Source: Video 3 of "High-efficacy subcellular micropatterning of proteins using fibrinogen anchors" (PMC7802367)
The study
The authors print proteins on PEG-coated glass with patterned UV light, using fibrinogen as an anchor to which other proteins are attached, and test how cells and purified proteins behave on the patterns.

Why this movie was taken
It tests a dual pattern carrying a Notch ligand. Live human U2OS cells stably expressing GFP-Notch1 (induced with doxycycline for 24 h) land and spread on the patterns, imaged by TIRF microscopy, which shows only signal close to the glass. Top row: control; bottom row: with biotin-DLL4, a fragment of the Notch ligand Delta-like 4. Left column, the patterns: cyan, central disc of fibrinogen-biotin plus NeutrAvidin, where biotin-DLL4 binds if added; magenta, surrounding fibronectin plus fluorescent fibrinogen for cell adhesion. Right column: GFP-Notch (green). Frame labels name Alexa647 (centre) and Alexa546 (surround); the caption names other dyes. Printed clock: 0 to 120 min. Scale bar 10 µm.

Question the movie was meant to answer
How is GFP-Notch distributed at the cell surface facing the glass over time, with and without DLL4 on the central pattern?

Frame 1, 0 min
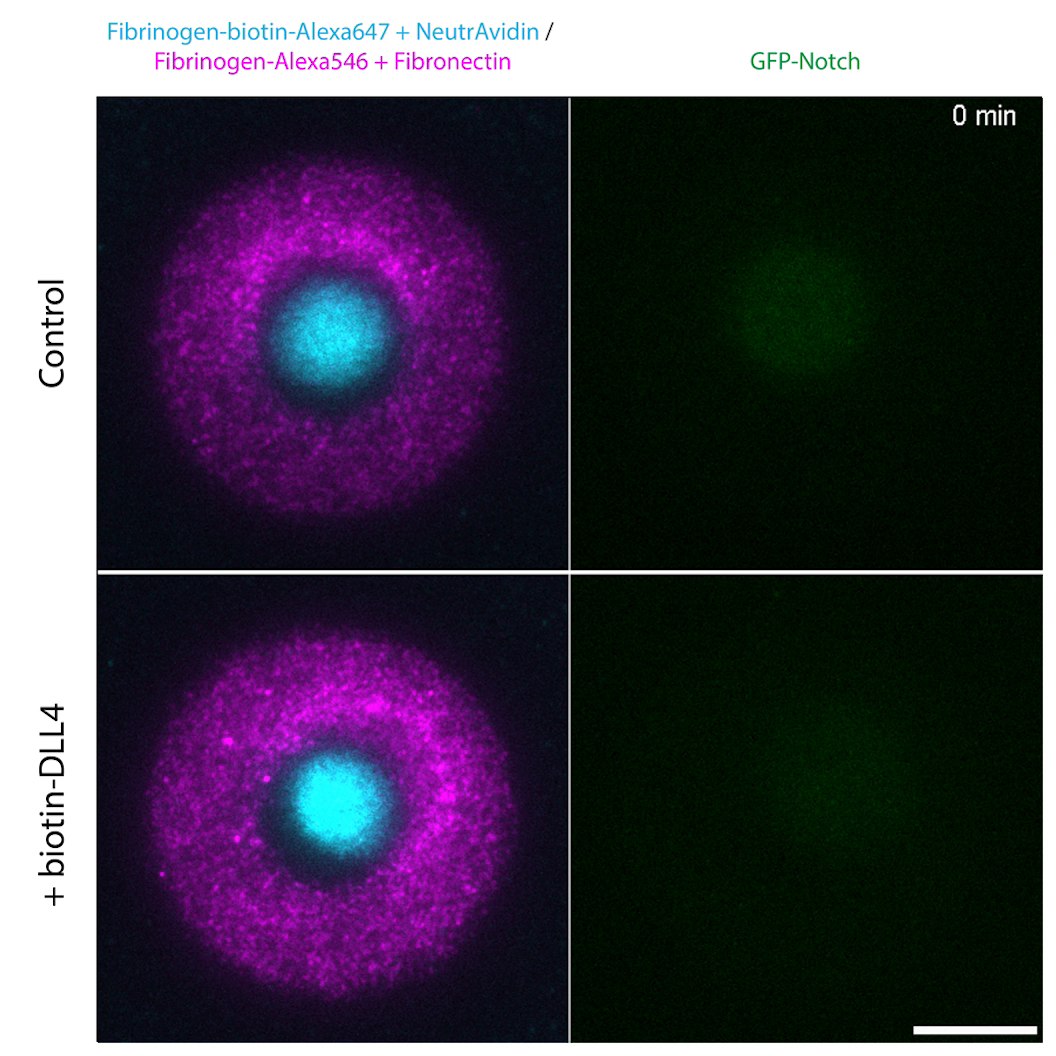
Notch1 is a single-pass receptor that normally meets Delta-like ligands on a neighbouring cell. From other work, pulling on the bound pair is thought to expose a cleavage site in Notch, and successive cuts by ADAM proteases and γ-secretase free its intracellular domain to regulate genes (PMC3145759). Here the glass stands in for the neighbour. The surrounding fibronectin gives the U2OS cell's integrins a foothold for spreading, while the roughly 10 µm central disc carries NeutrAvidin, with DLL4 captured on it only in the lower condition. If Notch diffusing in the membrane is trapped by immobilised DLL4, it should accumulate over that disc; the control shows whether the disc or cell shape alone would do this. GFP reports where the tagged receptor is, not whether it has been cleaved or is signalling.

At time zero neither cell has visibly attached over its pattern. Each gives only a hazy GFP patch about 12 µm across, with no edge, protrusions or clusters, and centred 2–4 µm away from the disc centre. This is probably light from a rounded cell body held above the glass rather than receptor in adherent membrane, so neither patch is evidence of recruitment. The fainter haze on DLL4 could mean a higher cell body or lower expression.

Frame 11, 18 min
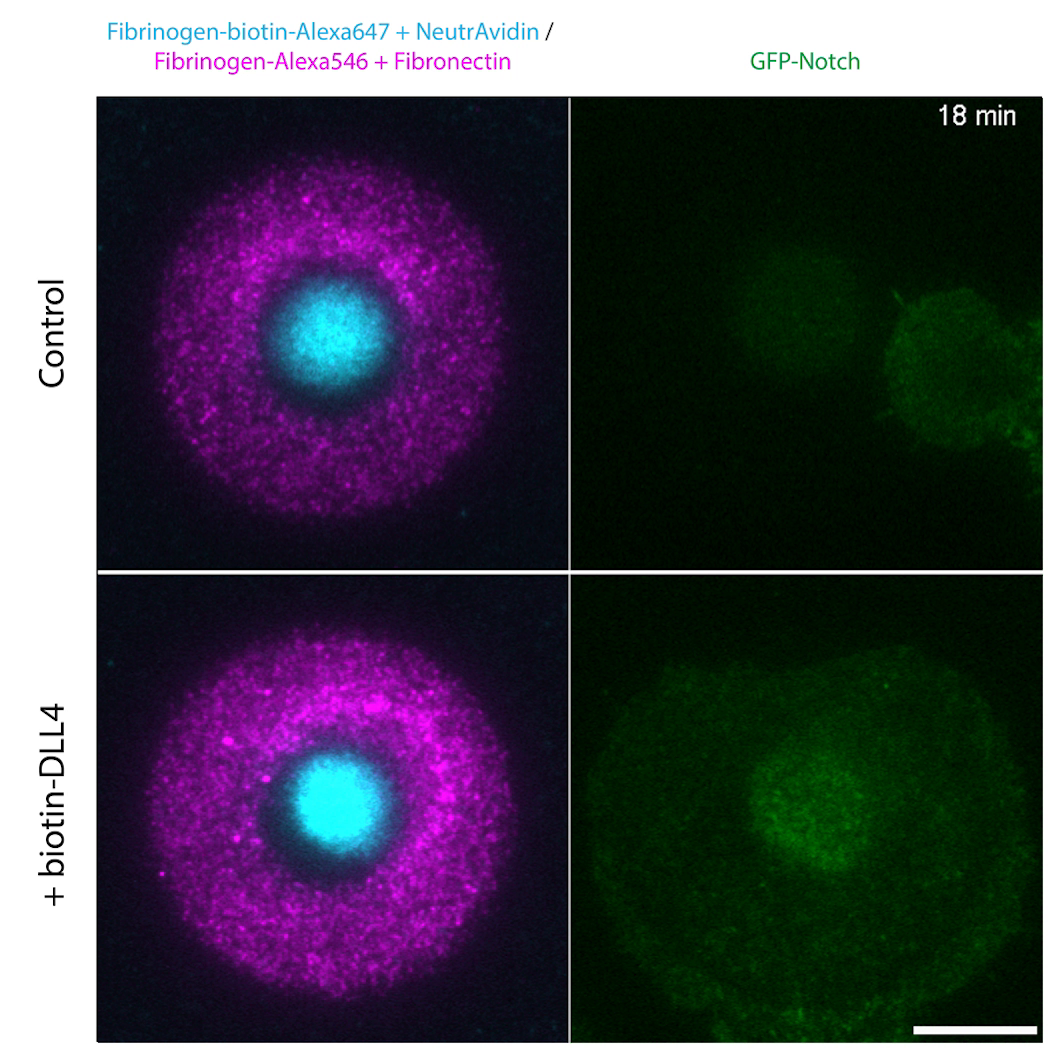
The cell on DLL4 has spread across the pattern, and its Notch is gathering where it touches ligand. Its adherent membrane enters from one side of the pattern at 11 min and reaches the disc by 15 min, advancing at about 3 µm/min, with GFP-Notch already brighter over the part of the disc it covers. By 18 min the footprint is about 36 µm wide, slightly beyond the fibronectin, and Notch fills a patch matching the disc. Enrichment within about 4 min of contact fits receptors diffusing in the membrane and being captured by immobilised DLL4. Tighter membrane apposition there would also brighten TIRF signal.

The control cannot yet exclude that: its adherent membrane, bearing fine protrusions, has advanced only over one side of the ring, without reaching the disc.

The control's haze keeps its place and brightness while a sharp footprint arises beside it, and on DLL4 haze extends ahead of the advancing edge at 15 min. Both fit cell bodies suspended above the glass, each reaching down first at an attachment to one side of the pattern.

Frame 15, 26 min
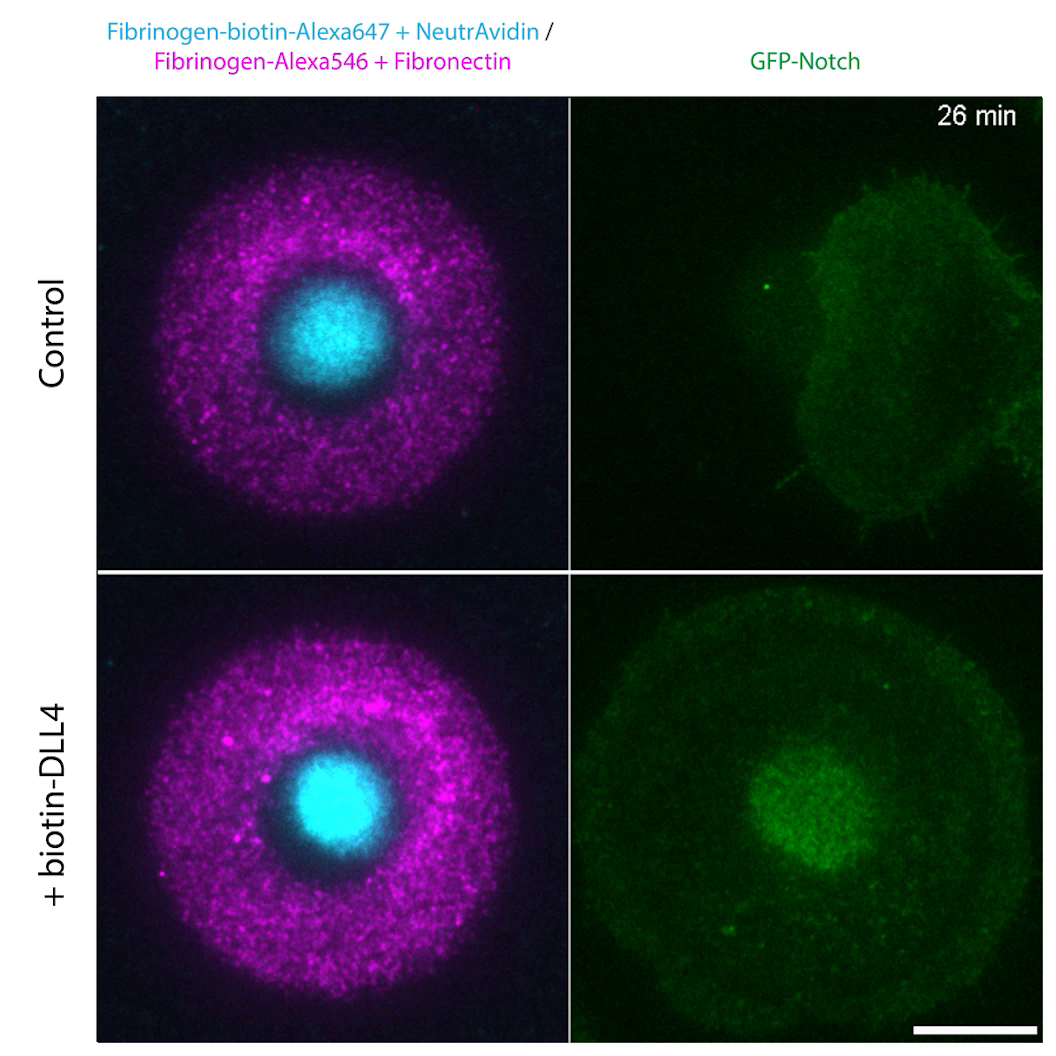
The cell on DLL4 has nearly finished spreading, yet its Notch keeps concentrating over the ligand. Its remaining free edge advances mostly by 22 min, giving a nearly circular footprint that overshoots the fibronectin by about 3 µm. The speckled tail that still ran off the pattern at 22 min is gone by 26 min, leaving a shallow indentation, so this cell has pulled in its rear and now rests wholly on the pattern.

From 18 to 26 min, GFP-Notch on the disc rises by about 60% above the neighbouring membrane, while Notch over the inner fibronectin stays about level. Continued gain after contact is complete fits receptors diffusing in and being retained by DLL4, without visible local depletion. The brighter rim at the cell edge probably marks where the thin lamella lies closest to the glass.

The control now becomes informative: its edge, carrying filopodia-like protrusions, advances at roughly 0.8 µm/min and covers nearly half the disc by 26 min. Notch brightens only where this edge passes beneath the cell-body haze, which still extends beyond it, and shows no disc-shaped enrichment. That weakens the idea that the NeutrAvidin surface or tighter apposition alone gathers Notch. Full coverage would test this better.

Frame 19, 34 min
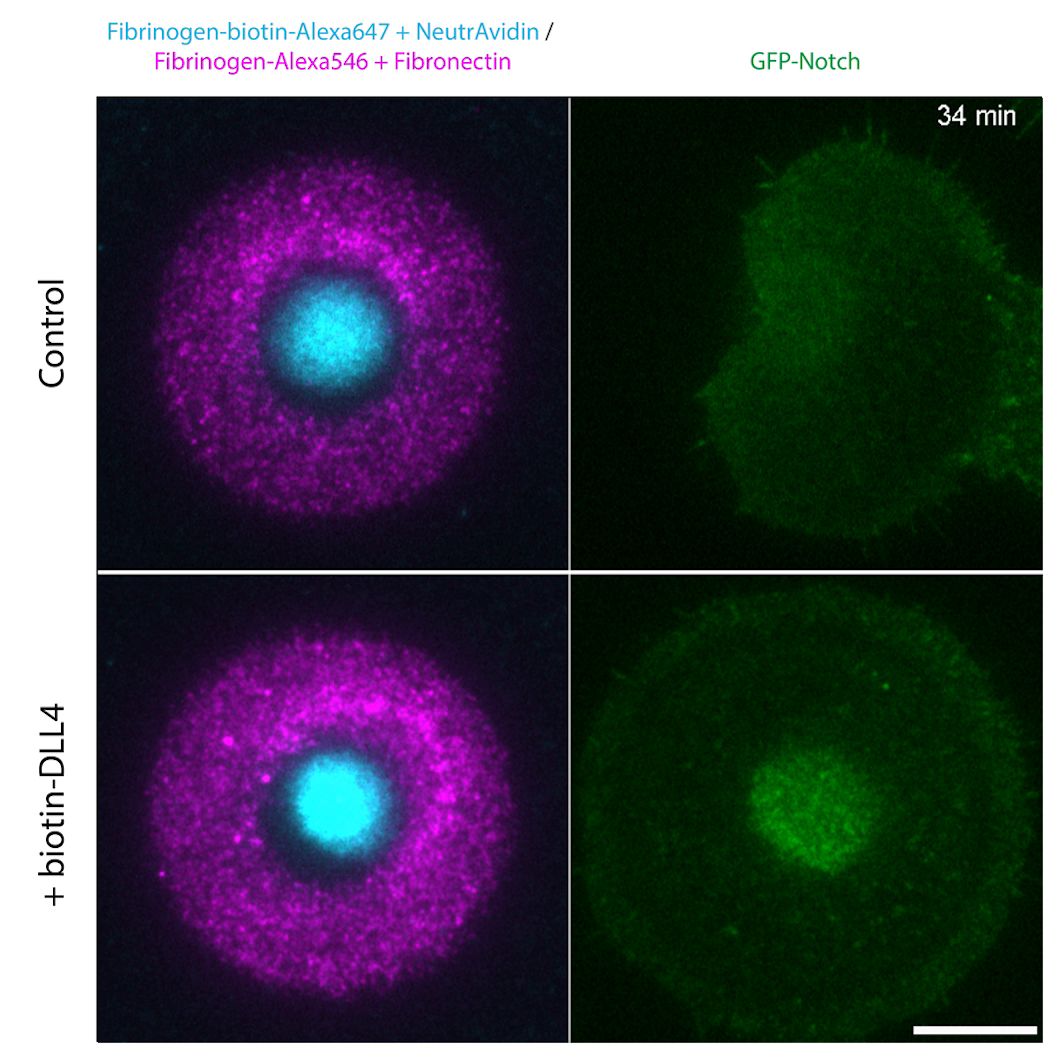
The control cell is crossing the disc and now gives a fairer comparison. Its two lobes advance over fibronectin at roughly 1 µm/min while the edge between them moves at about two-thirds of that speed, leaving a concave front over the disc. The disc sits in a roughly 12 µm gap in the fibronectin, so this fits integrins gripping the flanks more strongly than the NeutrAvidin surface. By 34 min the cell covers most of the disc.

The control's GFP signal is brighter near the disc, but the bright area has a diffuse boundary, lies off-centre where the haze was before the cell arrived, and at 30 min extends as haze beyond the adherent edge. Its excess over nearby membrane is no more than the earlier haze can supply. Light from the overlying cell body therefore explains it better than receptor binding to the disc.

On DLL4, the footprint barely changes, yet Notch over the disc rises by roughly another sixth and stays sharply bounded. Continued gain in an already spread cell supports ongoing capture by ligand; its fine grain may reflect small receptor-ligand clusters or uneven ligand.

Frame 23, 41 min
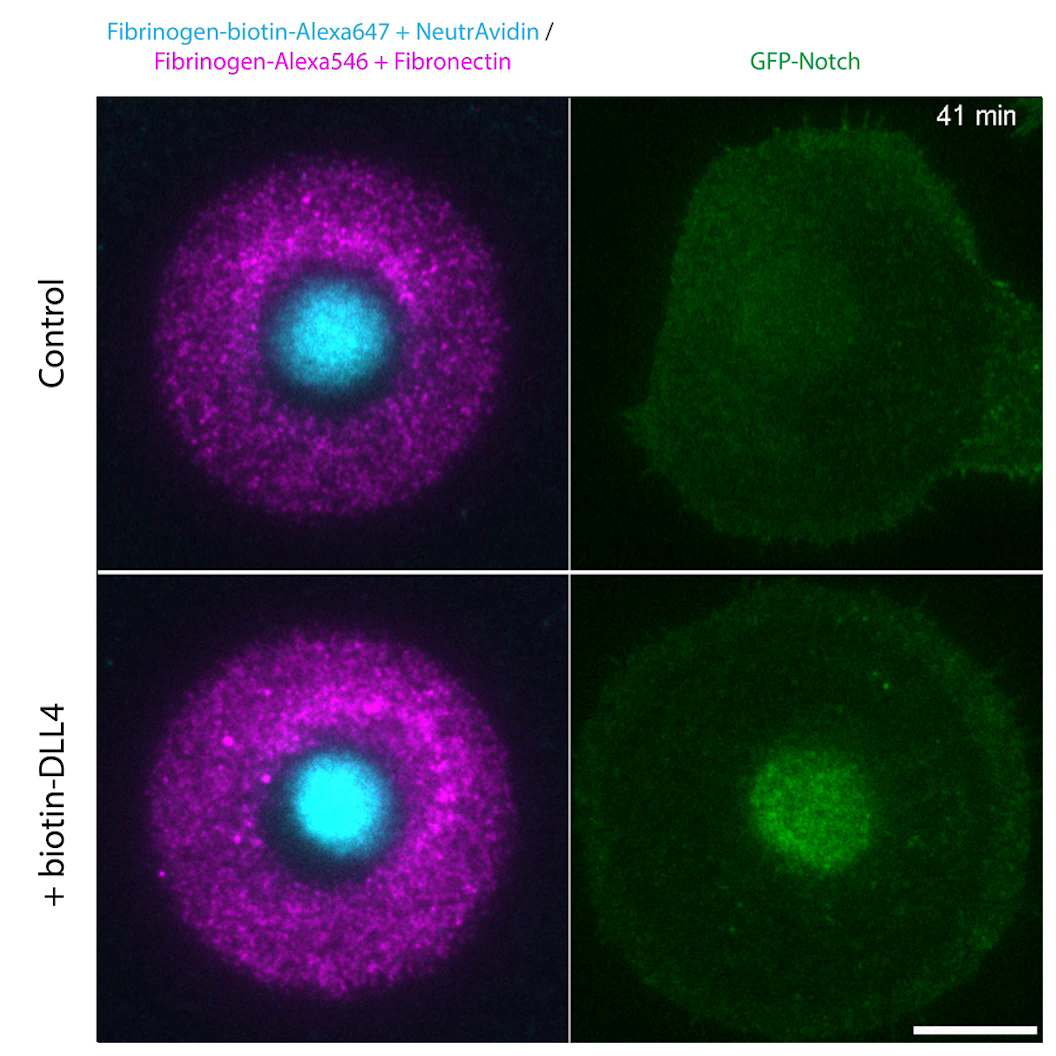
The control cell has now covered the whole disc without holding Notch there, which makes it the comparison this experiment needed. Its lagging front catches up quickly, at 1.0–1.5 µm/min until 37 min, so the concavity straightens. The edge then slows to under 1 µm/min as it crosses the far fibronectin, with a small protrusion reaching the pattern's outer margin. Renewed grip on fibronectin beyond the disc probably drives the catch-up, perhaps helped by tension along the edge between the lobes.

The control's off-centre bright area weakens by more than half between 34 and 41 min despite full coverage. The part of the disc outside it is no brighter than the surrounding membrane. That argues against binding to NeutrAvidin and fits a changing contribution of light from the cell body above, which probably flattens or shifts as the cell spreads.

On DLL4, the footprint holds steady and Notch over the sharply bounded disc rises by roughly another 15%. Lasting, growing retention now best distinguishes the ligand's effect.

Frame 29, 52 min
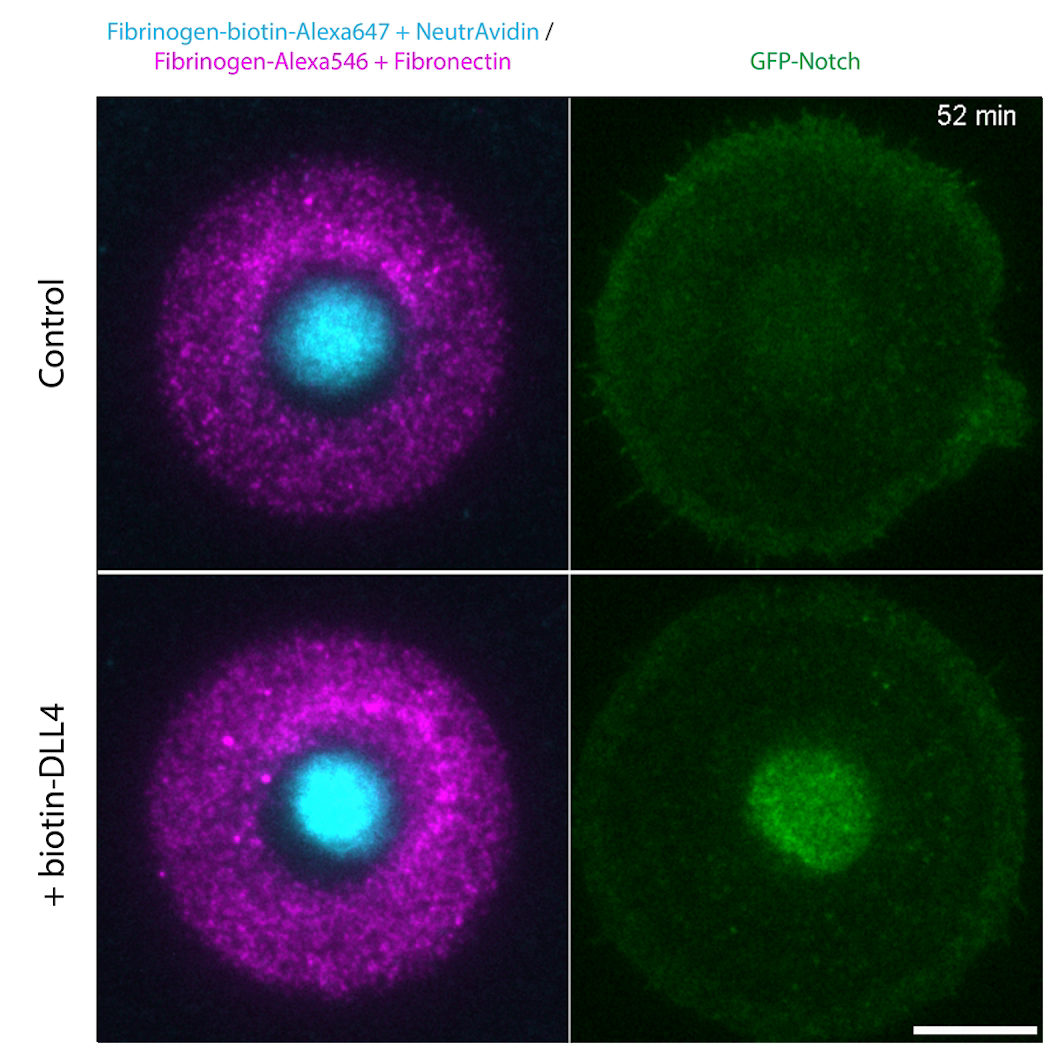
The control cell finishes moving onto its pattern by pulling in its rear. Its front gains 3–4 µm by 45 min, then slows to about 0.3 µm/min just beyond the fibronectin, probably because the PEG outside offers little grip. The tail narrows through 49 min, and by 52 min it is a short knob at the margin of a nearly round footprint. Actomyosin contraction and release of rear adhesions are likely, though neither is labelled. The stronger Notch signal in the tail may be membrane gathered as it shrinks.

The control now also has a brighter rim around a dimmer interior, so that pattern does not require DLL4 and probably reflects how closely each region lies to the glass. A faint, diffuse central patch remains, still displaced from the disc toward the original cell-body haze, so it is not a good match for receptors held by the coating.

On DLL4, the footprint is stable while Notch over the disc gains less than a tenth and stays sharply bounded. Accumulation is slowing, as expected if capture sites are filling or loss is catching up with arrival. With cell shapes now similar, spreading alone cannot explain that accumulation.

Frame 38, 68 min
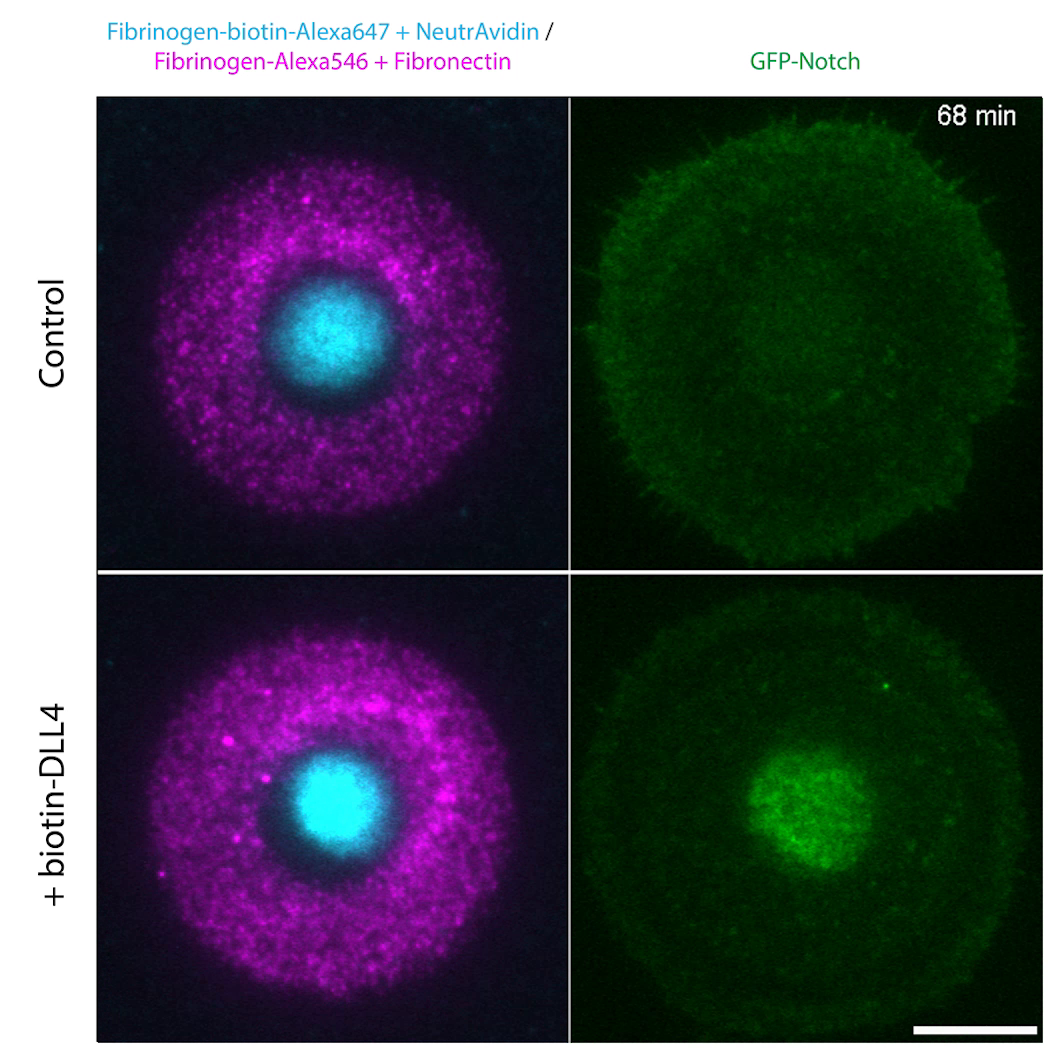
The control cell completes its radial spreading by absorbing its former tail. By 56 min the knob has shrunk to a bump, while the edges beside it push out by up to a few micrometres. By 64 min the footprint is nearly round, and at 68 min only a small indentation remains. Lamellar protrusion beside the tail, as well as rear retraction, therefore closes the outline.

The control's faint GFP-Notch patch persists but remains displaced toward the earlier haze, which favours light from the cell body over weak binding to the disc. From about 60 min a few small spots gather along one border of the disc, 5–6 µm from its centre, where protein density changes. They could be membrane folds or vesicles.

On DLL4, Notch over the disc gains only about 5% more, approaching a plateau through ligand saturation or a balance between capture and loss. Its brighter grains keep their places through this interval. Capture therefore seems to occur at fixed sites, as expected for receptors held by unevenly printed, immobile ligand. The rim around the cell begins to fade late in the interval while the disc does not. Neither shows that Notch is being cleaved.

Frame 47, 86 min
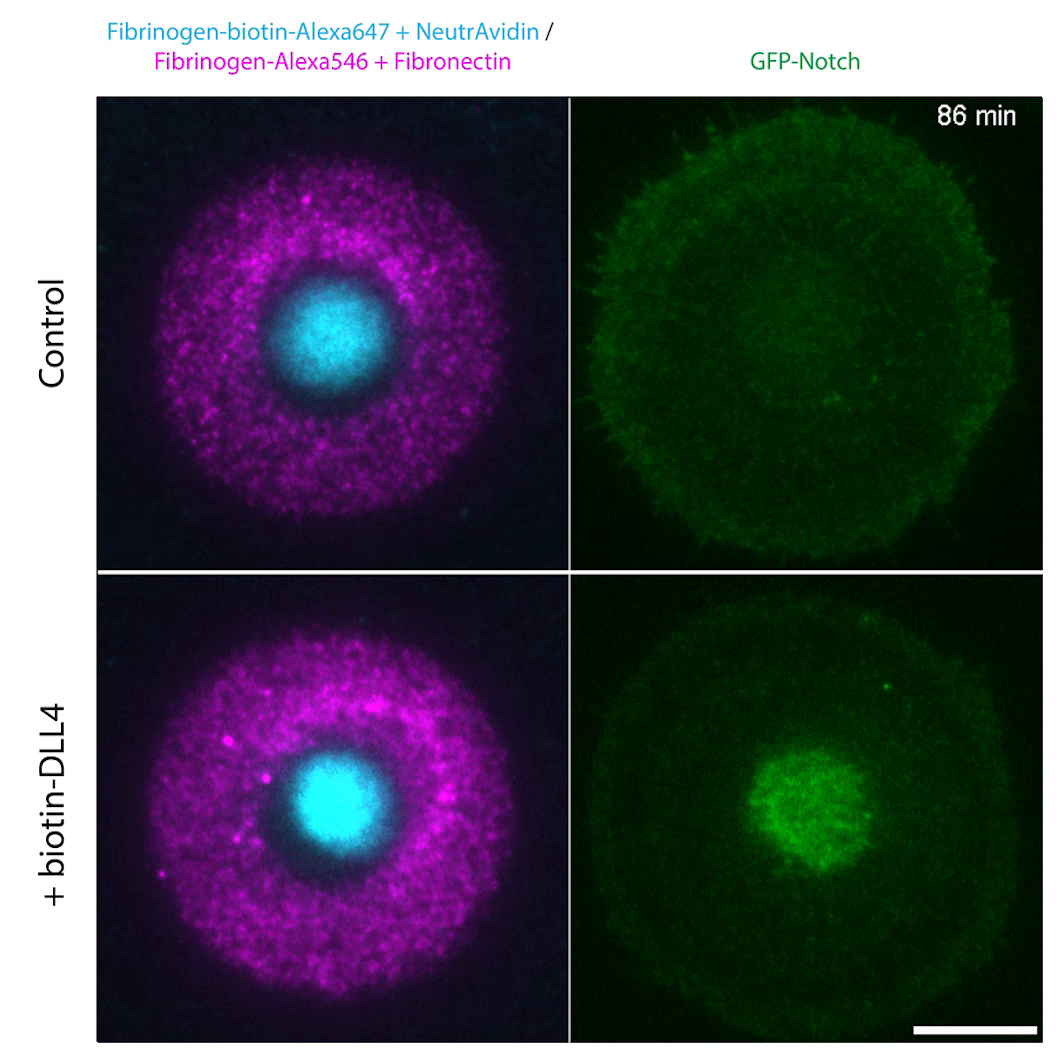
Notch distribution over ligand has reached a plateau while both cells stay spread and their edges keep remodelling. The control cell fills its last indentation by 71 min, but its margin then buckles inward on one side at 79 min, beside a bulging lobe, and is largely smooth again by 83 min. Such local reversals over a few minutes fit alternating lamellar protrusion and retraction, probably because membrane beyond the fibronectin has little to hold. The control's area is roughly settled, but its edge is not.

The control's faint central patch neither strengthens nor sharpens and stays off-centre from the disc, so nothing accumulates there without ligand.

On DLL4, Notch over the disc stays within about 2% of its level at 68 min, roughly five times the signal of the neighbouring membrane. The cell's rim meanwhile loses nearly a fifth of its signal, against about a tenth in the control, through bleaching, looser contact or receptor loss. Notch grains over the disc remain where they were, although their outlines now look somewhat streaky; this persistence fits immobile ligand better than freely moving clusters or shifting folds.

